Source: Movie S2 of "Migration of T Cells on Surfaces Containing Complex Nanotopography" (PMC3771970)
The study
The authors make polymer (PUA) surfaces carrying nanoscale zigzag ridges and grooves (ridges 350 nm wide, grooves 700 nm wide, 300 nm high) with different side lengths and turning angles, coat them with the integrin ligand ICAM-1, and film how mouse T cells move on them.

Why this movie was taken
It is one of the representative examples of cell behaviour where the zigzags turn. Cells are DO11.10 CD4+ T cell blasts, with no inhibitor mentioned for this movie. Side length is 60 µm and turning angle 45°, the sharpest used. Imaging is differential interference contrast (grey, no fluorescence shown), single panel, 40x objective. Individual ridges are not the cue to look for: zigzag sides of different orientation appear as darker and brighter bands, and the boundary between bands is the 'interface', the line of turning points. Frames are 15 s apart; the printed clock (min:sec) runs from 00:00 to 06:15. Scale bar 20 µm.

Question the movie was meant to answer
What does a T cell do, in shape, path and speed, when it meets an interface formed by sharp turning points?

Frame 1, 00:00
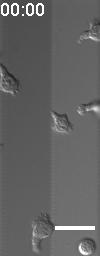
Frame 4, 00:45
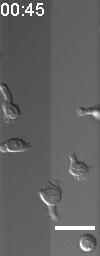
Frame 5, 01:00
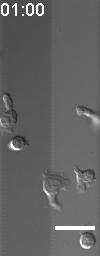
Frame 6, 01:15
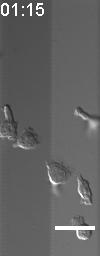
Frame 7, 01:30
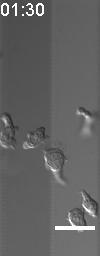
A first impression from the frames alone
Neighbouring lines of turning points may act as one-way lanes with alternating direction. Frames: the tracking cell stays on the central line for about 5 min in one direction. The leftmost cell follows the next line the opposite way for most of the movie. From about frame 15, further cells come down near that same line, also in the leftmost cell's direction. No cell is seen tracking a line for long in the other direction. Inference: with ridges tilted about 22° from each line, and the fold inverted at alternate lines, a moving cell is steered into a line for one heading and away from it for the other. A symmetric zigzag with no net polarity would then sort cells into antiparallel lanes by heading, which is more than a local obstacle or a turn. There are few cells, ridge directions are inferred, and the outer lines lie partly out of view.

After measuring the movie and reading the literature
Neighbouring zigzag fold lines carry T cells oppositely
In one movie of T cells on a sharply zigzagged surface, the two cells that followed a line of corners for minutes ran in opposite directions on neighbouring lines, as the zigzag geometry would favour, but two cells cannot show it is a rule.

What is missing comes first. No movie here holds enough line encounters to test direction, and ridge direction cannot be seen in this one. The claim rests on two of two long line-followers in one movie; neither of the other two movies repeats it.

T cells crawl on nanoscale ridges folded into sharp zigzags, and the authors distinguish cells that cross a line of corners from cells that run along it. Here the central cell climbs 105 µm while the leftmost cell descends 80 µm, each along its own line 24 µm apart. On their lines neither drifts sideways by more than 1.5 µm net over 4.75 minutes, although following one ridge would have moved them over 30 µm. Three shorter episodes agree. Of steps near a line 56 go the proposed way and one the other, but 42 of them belong to the two long cells. Later left-hand cells soon jam.

The proposed cause needs to know which way the corners point. Mid-band paths suggest that the central line points up, though these are partly the same cells. Printed panels show faint hatching of the opposite sense. This is probably a sampling artefact: dots along each line repeat every 1.92 µm, so the ridges are about 0.74 µm apart, as the micrograph suggests, and 0.5 µm pixels reverse their apparent tilt. The hatch angle was read by eye.

Given that polarity, ordinary contact guidance is sufficient. Simulated cells that merely align with ridges stay longer on a line when heading where it points, and show no bias without alignment. The simulation was not fitted to these cells.

Several measurements go against the reading. In S1 an untreated cell enters a fold in the favoured heading yet crosses. In S3 a CK-636-treated cell first moves about 20 µm in the disfavoured heading. Within this movie, one climbing cell fails to converge steadily on the central line, and another reaches that line and turns back. Strict one-way lanes are therefore unlikely; a bias is about as likely as not.

The source paper reports migration along interfaces but, in what I read, pools both directions, and Figure 3C omits the opposing cell. The nearest other paper opened describes antiparallel endothelial streams on straight grooves, a collective effect. What remains new is direction relative to fold polarity.

The decisive test is to re-score the authors' 44 cells at 45° by heading and fold polarity; equal line-following both ways would refute the idea.

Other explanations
1. Chance headings of two persistent cells; lines hold cells equally in both directions. For: 2 long cells, opposite half the time; S1 and S3. Against: the 3 short episodes agree, and ridge alignment alone predicts a bias. About 0.4.
2. Opposite ridge orientation, as printed hatching shows at face value. Against: its tilt and the dot period fit aliasing, and mid-band paths run the other way. About 0.1.
3. Left cell moves through the band and not along the line, or the crop misleads. Against: no net sideways drift over 76.5 µm. About 0.1.
4. Cell-cell contact or following. For: the sixth cell moves with the central cell; later left cells cluster. Against: both long cells were on course before those contacts. About 0.05 as sole cause.
5. Flow or gradient. Against: cells 24 µm apart run opposite ways at once and round cells stay put; agarose limits convection. Under 0.03.
(Rivals can overlap.)

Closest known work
Nearest: PMC3771970 (opened), the source. Same: T cells migrating along fold lines. Left as new: direction relative to fold polarity, and opposite directions on adjacent lines (2 cells).
PMC9120158 (opened, passages): antiparallel endothelial streams on straight microgrooves. Same: opposite lanes without net substrate polarity. Differs: collective, 100-150 µm wide, need cell junctions, not set by folds.
PMC12470623 (abstract only): arrowhead micropatterns bias osteoblasts one way; asymmetric pattern by design.
PMC4153665 (abstract only): ratchet surfaces bias axon growth one way.
PMC7642591 (abstract only): contact-guidance review, not opened.
From memory, not located: bacterial polar jets in liquid crystals with alternating splay/bend stripes, perhaps the closest physical analogue; my search failing to find it shows the search is limited.

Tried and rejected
Fourier analysis of movie background for ridge direction: no left/right difference because 8x8 block compression erases the sign. Printed hatching at face value: judged aliased. A file listing that printed nothing was redone. Segmentation merges touching cells in frames 5-26, so those positions were read by hand. Strict one-way lanes: rejected as unsupported by 2 long cells and by S1 and S3. Six literature searches found no direct report.

